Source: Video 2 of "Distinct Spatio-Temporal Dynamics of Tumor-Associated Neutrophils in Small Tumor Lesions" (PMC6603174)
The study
The authors inject mouse oropharyngeal carcinoma cells (MOPC, EGFP-labelled) into the ear dermis of living, anaesthetised Catchup IVM-red mice, whose neutrophils express tdTomato. They use intravital two-photon microscopy to follow neutrophils in and around the lesion, and elsewhere test a CXCR2 blocker; no blocker is mentioned for this movie.

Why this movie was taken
It covers the first hours after injection, when lesions are too small for ordinary histology. Single panel, imaged through intact, depilated ear skin; maximum-intensity projection of a 3D stack. Red: neutrophils (may look magenta because they weakly take up Qtracker; epidermis can also give weak red autofluorescence). Green: tumor cells. White: collagen (second harmonic signal). Blue: Qtracker, injected into the blood to show vessels; it can leak. Filming starts 45 min after tumor cell injection; the printed clock counts from the start of filming, 0:00:00 to 1:07:30, 136 frames, about 30 s apart. Axes in µm, labelled every 50 µm; the field is roughly 460 µm wide.

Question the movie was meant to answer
Where are neutrophils relative to the vessels and the tumor cells in this period, and do their number, position and movement change over time?

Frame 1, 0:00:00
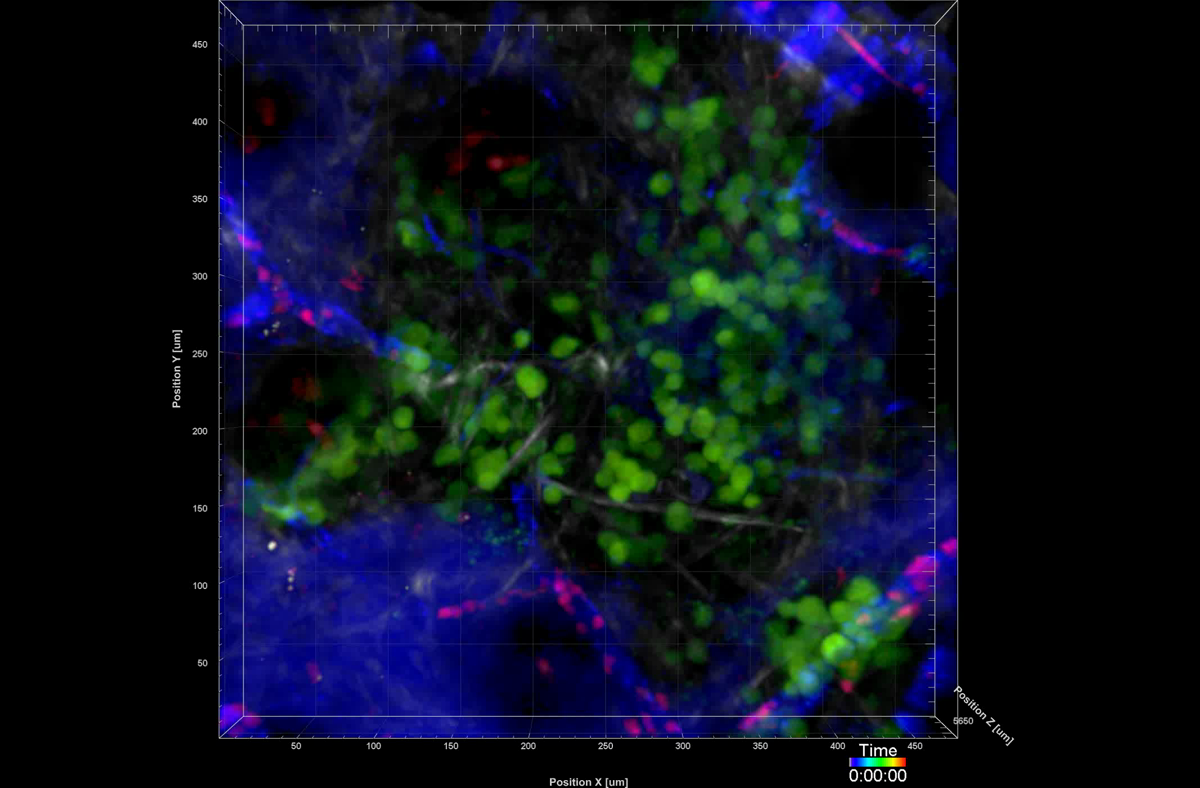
Tumor cells have just been placed in the ear dermis, and the host's innate response still seems largely confined to the blood vessels. Normally neutrophils circulate; when tissue is injured or signals danger, activated endothelium captures them by selectins and integrins, and they crawl, cross the wall (mostly at postcapillary venules) and follow chemoattractants, including CXCR2 ligands, through the collagen matrix. The movie tests whether and when they do this for a minute, fresh lesion, though the injection itself also wounds tissue.

At 45 min after injection, the EGFP-positive carcinoma cells are rounded and loosely packed, as expected of cells delivered in suspension that have not yet spread, with collagen fibres running among and around them. tdTomato neutrophils form single-file rows along Qtracker-marked vessels at the lesion's margins, suggesting cells held in or against small vessels; a projection cannot tell lumen from wall. The main tumor mass is nearly free of them. A smaller tumor cluster overlies a neutrophil-bearing vessel, so apparent contacts there may only be overlap in depth. Diffuse Qtracker beside the lesion suggests leaky vessels, probably from needle damage or early inflammation. Faint red patches in the dark rounded areas, probably hair follicles, may be autofluorescence rather than neutrophils.

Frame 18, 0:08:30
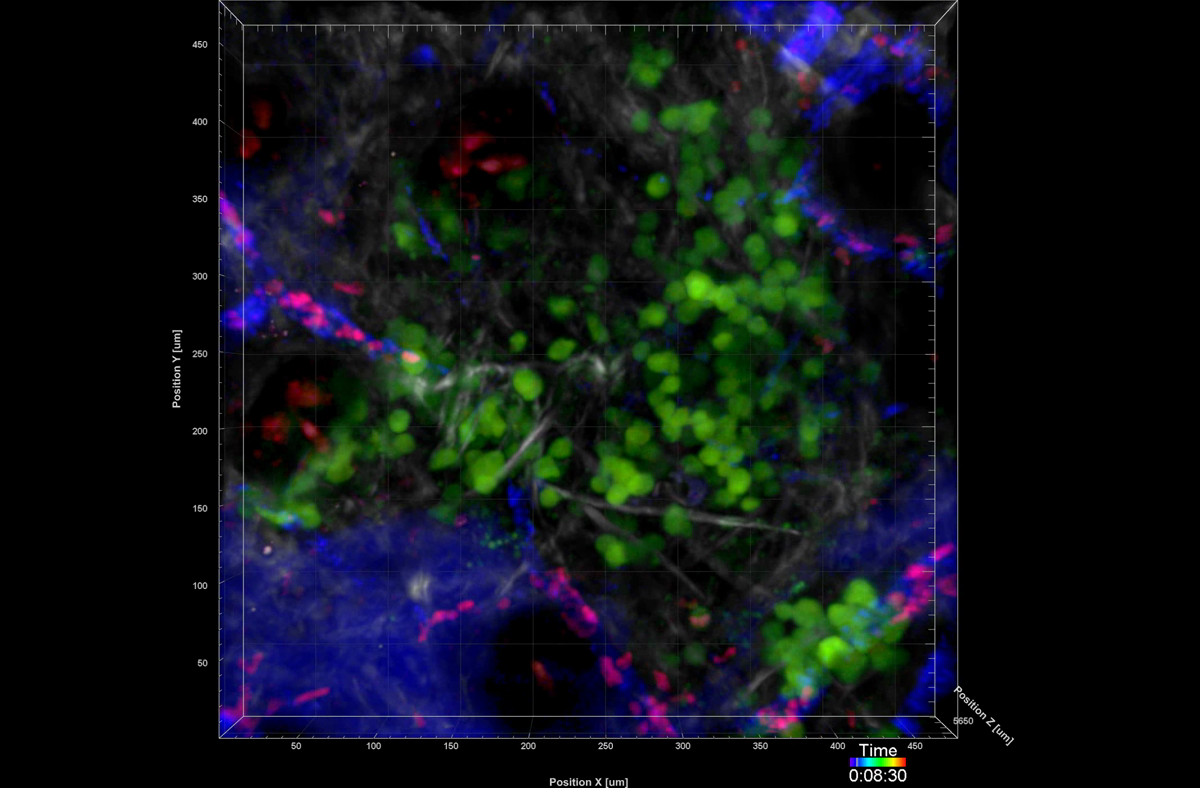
Recruitment is building within the vessels faster than neutrophils are entering the tumor. Along the vessel beside the left-hand follicle, a few spaced neutrophils become a crowded row within minutes, extending toward the tumor cells at its end, where one cell stays from about 1:30 onward. The row beside the lower follicle fills as well. Such retention against blood flow suggests adhesion to activated endothelium, although slow or blocked flow in an injured vessel could also trap cells. In the branch pointing at the main mass, capture fails: a string of neutrophils appears at 4:00 and another at 7:00, and each is gone 30 seconds later, as expected of cells still carried by blood.

Some neutrophils now lie off the marked vessels, in the dermis between the lower follicle and the small tumor cluster and above the left vessel. There one moves away from the vessel wall after about 4:00 while another, present from the start, stays put. Extravasation has probably begun, though no wall crossing is resolved. The main mass remains nearly neutrophil-free, and its carcinoma cells stay rounded and in place. Diffuse Qtracker over the mass halves within about 3 minutes, through clearance or a small focal shift, so it cannot show that leakage has stopped.

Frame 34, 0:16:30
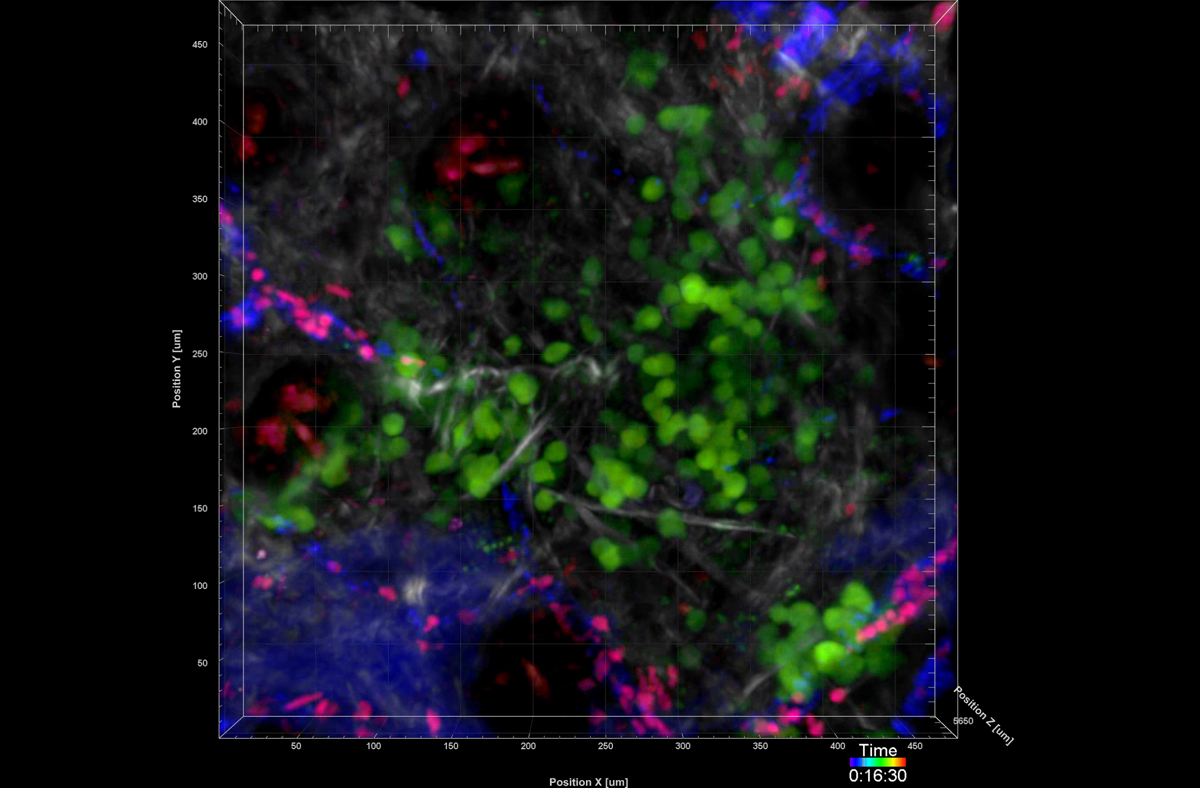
Neutrophils are now leaving the vessel tracks in numbers, so recruitment is shifting from adhesion toward movement through tissue. The compact row beside the lower follicle loosens, while a dense group builds at its lower end from about 12:30 and spreads off the Qtracker-marked vessel, into the dermis facing the small tumor cluster. Others spread out in the tracer-filled tissue nearby. This fits extravasation at a permissive venule segment followed by crawling, perhaps with neutrophils attracting one another (LTB4 relay in other wounds), though needle damage could set the site and crossings remain unresolved.

One neutrophil above the left vessel appears to travel roughly 100 µm in 8 minutes, a typical interstitial speed, but not toward the tumor. Cells still crowd that vessel, and a row lengthens along the vessel at the small cluster, where depth overlap remains possible. Neutrophils briefly re-enter the branch pointing at the main mass around 12:30; the rounded carcinoma cells there remain almost uncontacted.

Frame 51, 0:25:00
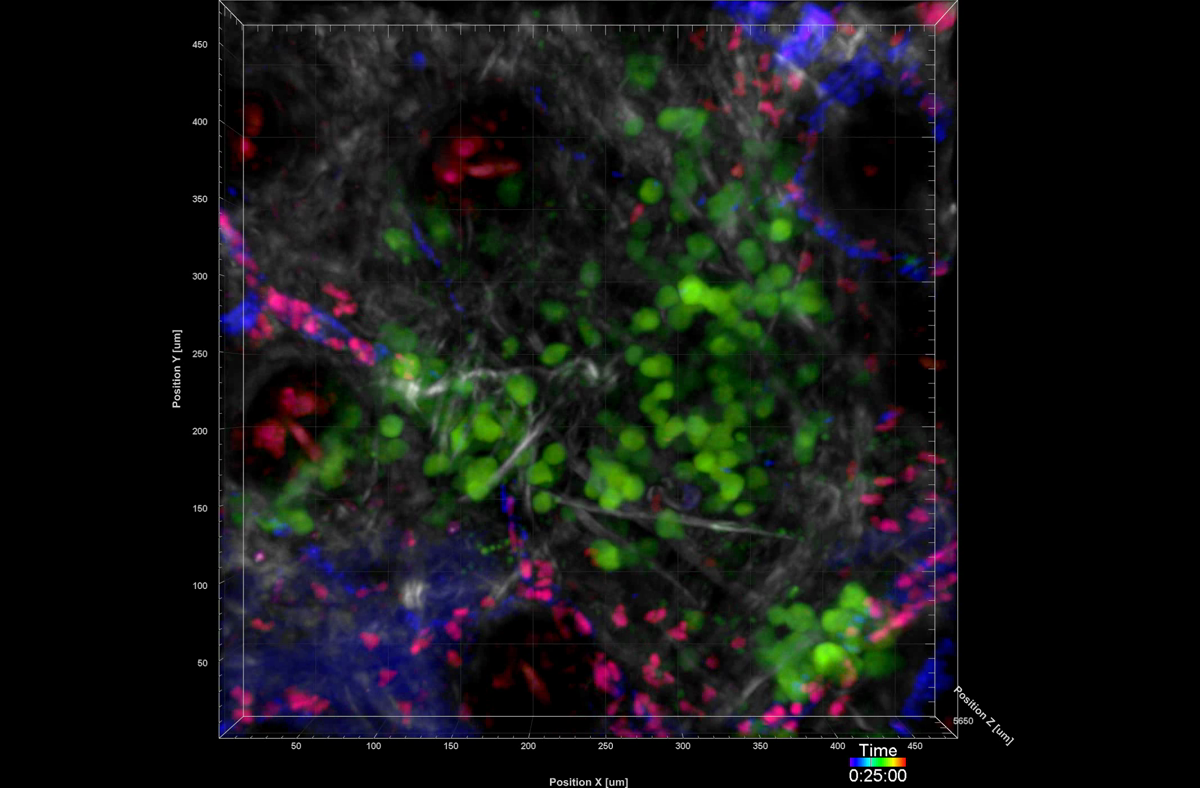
Neutrophils are now entering the dermis from several vessels at once, so recruitment has become a broad front around the lesion. Beside the vessel at the small tumor cluster, first single cells and then, from about 22:00, a scattered group appears in the collagen facing the main mass. The dense group by the lower follicle breaks up into separate cells spread toward the small cluster, and more gather beside the upper vessels. The vessel rows stay crowded while tissue numbers rise, so new arrivals probably replace those that exit.

Capture also reaches the branch pointing at the main mass. Earlier strings of cells cleared it within 30 seconds, but from about 21:30 neutrophils line it almost continuously. Where it joins the vessel by the lower follicle, neutrophils thin out around 17:00–20:00 and then regather as a clump, possibly a preferred exit site.

A few neutrophils now reach the main mass: one passes along its collagen at about 19:30–21:30, and others lie at its edges by 25:00. Such brief visits look more like scouting than accumulation. Inward spread fits chemoattractants from tumor cells or needle-damaged tissue; the movie cannot separate them. The carcinoma cells stay rounded and in place.

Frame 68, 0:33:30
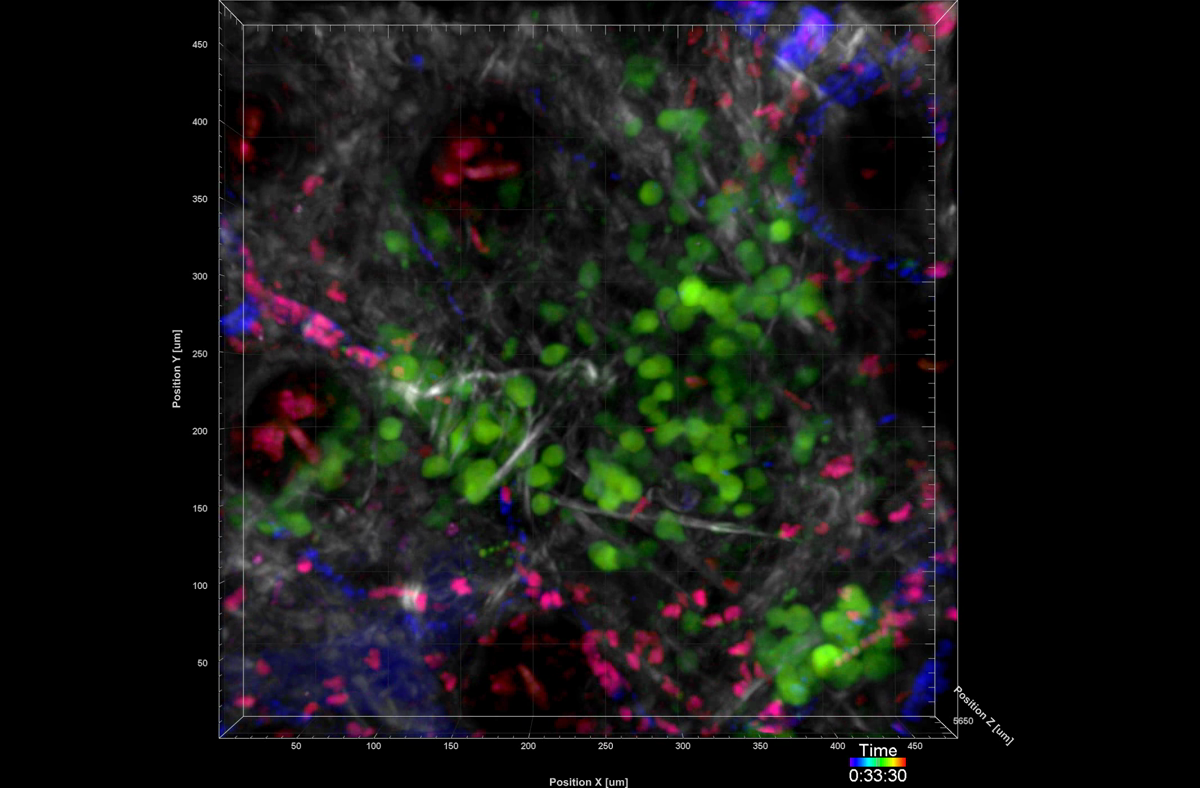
Neutrophils are now crossing the tissue between the vessels and the main tumor mass, and interstitial migration brings the first of them among the carcinoma cells. One slender, dim neutrophil at the mass's lower collagen fibre at 25:00 moves about 50 µm inward by 29:00, roughly 11 µm/min, and then overlies the same carcinoma cell until about 32:00. From about 28:00 other lead cells leave the crowd by the lower follicle and move up through the collagen to the mass's lower edge. Their stretched shape fits squeezing through a matrix, but they may lie above or below the tumor cells.

On the side facing the right-hand vessel, scattered neutrophils draw into a small clump from about 32:00, possibly an early swarm, though chance meeting is equally likely so soon. The row beside the small cluster thins unevenly after 29:00, consistent with cells leaving faster than they are replaced, whereas the left vessel grows more crowded. The clump at the branch junction by the lower follicle also persists. Some neutrophils wander into dermis away from the tumor, so guidance is not uniformly inward. The carcinoma cells stay rounded and in place, with no visible loss.

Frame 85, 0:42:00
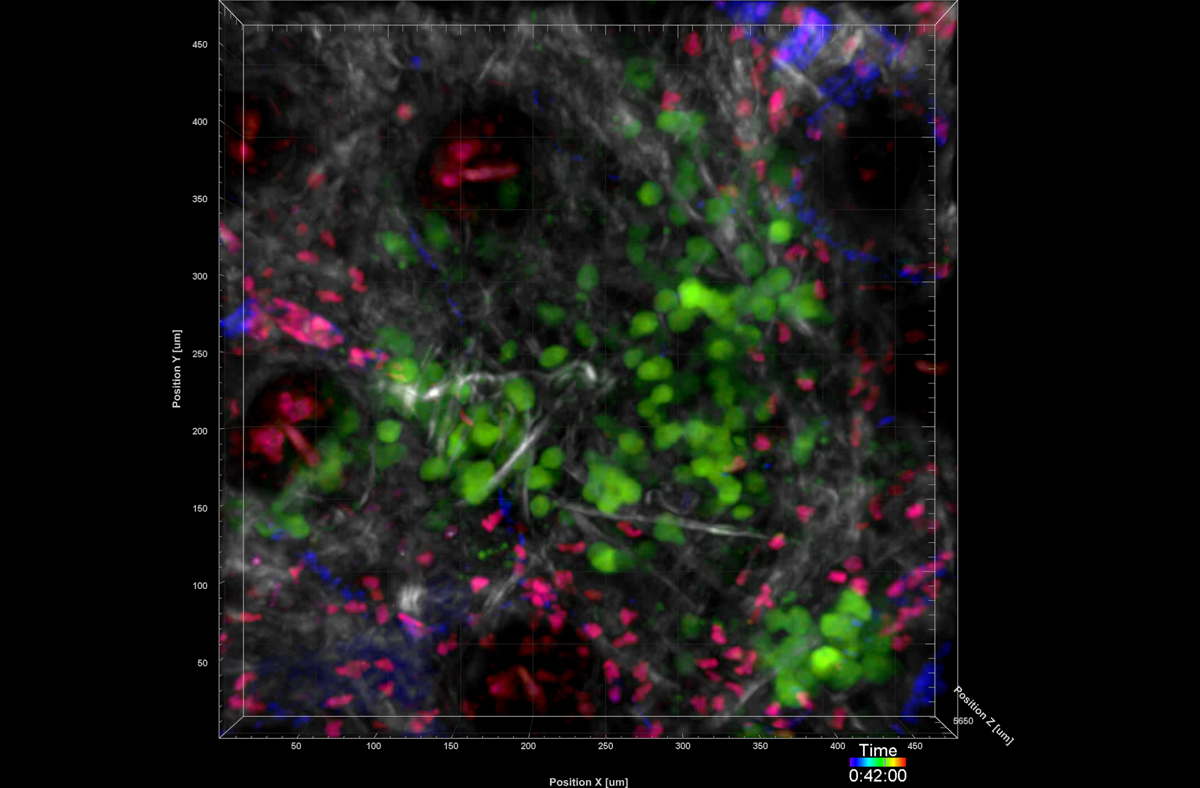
Neutrophils now patrol the dermis around the tumor as individual motile cells, and entry into the main mass remains sparse. The clump I called a possible early swarm did not grow: its neighbourhood holds separate cells by 35:00, a short chain forms along the collagen by 36:30, and those cells have scattered by 38:00–39:00. Between the lower follicle and the small cluster, five or six neutrophils bunch tightly at 37:30–39:00, loosen, and bunch again around 41:00. Transient swarms that cells leave again are known from infected mouse tissue [PMC9038224], so short-lived mutual attraction and chance crowding both remain possible.

Neutrophils also spread along the mass's right flank, while others collect in the dermis above the left vessel, now at its most crowded, consistent with continuing exit there. The row across the small cluster has largely emptied, suggesting that many of those cells were in the vessel rather than attached to tumor cells.

Contacts look short: one neutrophil lies against an isolated carcinoma cell at 39:00–40:30 and is gone by 42:00. Carcinoma cells stay rounded with no visible loss, favouring probing over killing, though depth overlap could mimic contact.

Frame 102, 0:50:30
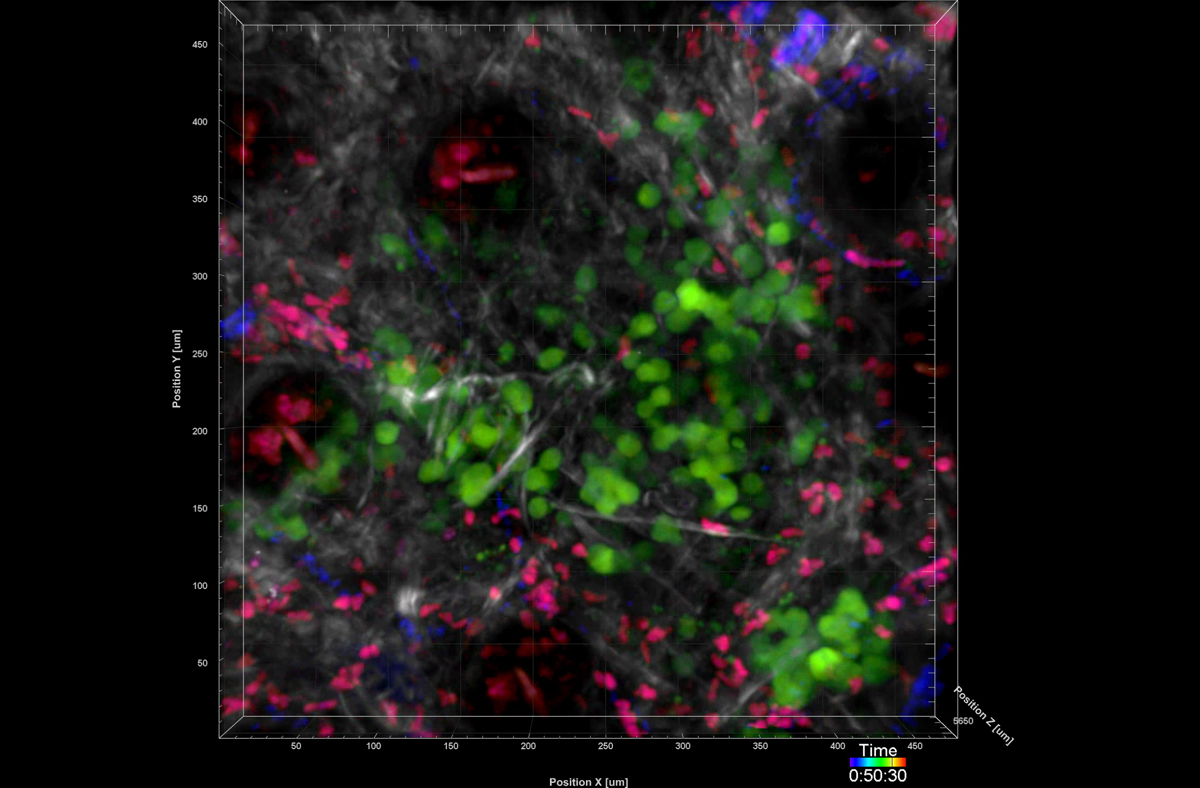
Neutrophils are now using the dermis between the small cluster and the main mass as a migration route, and some that enter the tumor stay longer. From about 43:30 several gather where a long collagen fibre ends near the mass. Another group forms on its right flank by 49:00, and from about 48:00 neutrophils lie stretched along the fibre. This fits contact guidance, or simply the open path beside a fibre, since neutrophils follow gaps of least resistance [PMC9038224]. Small EGFP-positive specks lie near that fibre end and beside the small cluster; if they are debris from injured carcinoma cells, they could help draw neutrophils locally, but this is a guess.

Within the mass most neutrophils change place between frames, but one seems to creep only about 35 µm among the carcinoma cells between 45:30 and 50:30. The clump at the branch junction by the lower follicle becomes dense around 44:00 and stays so. The row across the small cluster refills for a frame or two at 43:00, 46:30 and 49:30, pointing to intermittent vessel traffic, while the left vessel's row loosens after 46:00. From about 48:00 a neutrophil some 45 µm long lies along the narrow right-hand vessel, probably squeezed within it. Carcinoma cells stay rounded, with no obvious loss.

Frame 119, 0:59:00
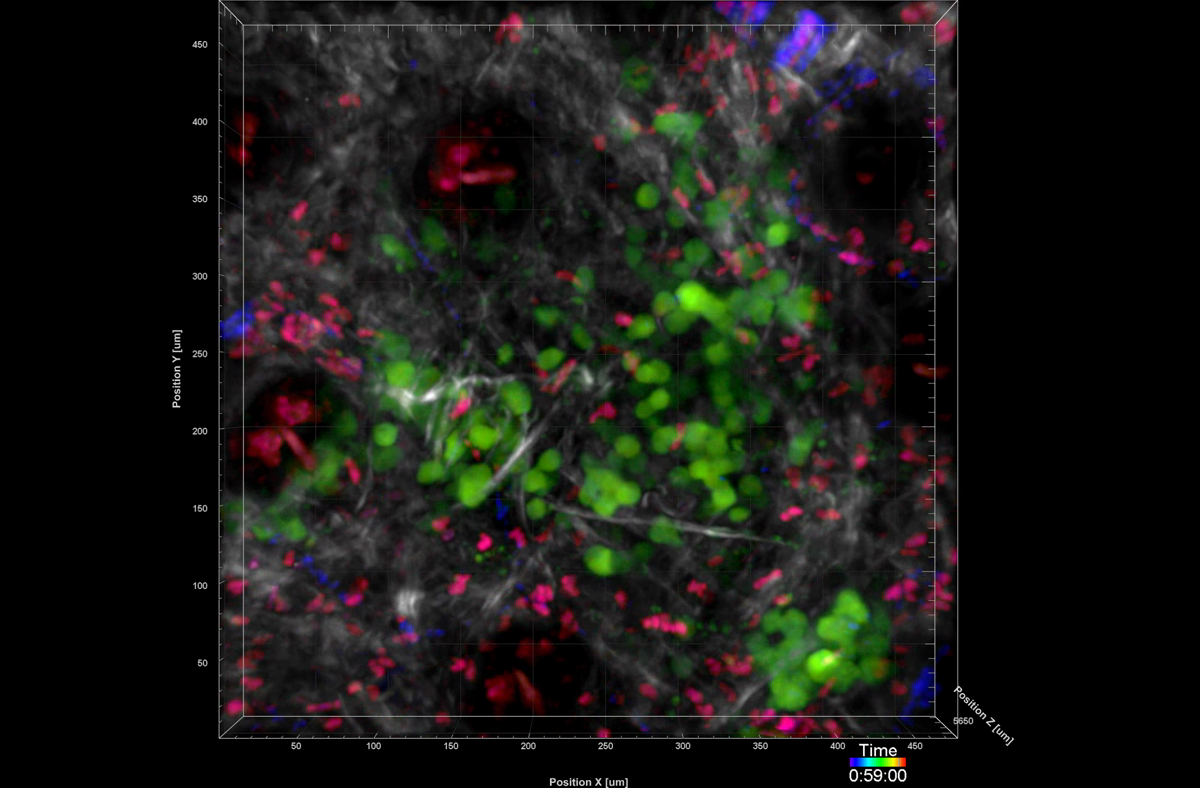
Neutrophils are now penetrating between the carcinoma cells more often, so the visits that began at the tumor's edge are reaching its interior, and some last. A stretched neutrophil on the long collagen fibre creeps about 30 µm inward, reaching the curled collagen among the tumor cells by 54:30, and remains there until about 56:00, supporting matrix guidance. Another enters the left lobe from below at about 53:30, moves up between its cells and fibres by 57:30, and is still inside at 59:00. Several others occupy the gap between that lobe and the main mass by then. Depth overlap still prevents proof of contact.

Below the left lobe, several neutrophils gather on and beside a row of EGFP specks between about 54:30 and 58:30. They could be sampling tumor-cell debris, or merely leaving the crowded junction nearby. At the fibre's outer end, neutrophils form another short chain at 55:00 and separate by 59:00, again without lasting. A row briefly refills across the small cluster around 52:00 and thins. The left vessel's crowd spreads farther into the dermis, and scattered cells multiply in the collagen above the mass, so recruitment probably continues. Carcinoma cells remain rounded and in place, without obvious killing.

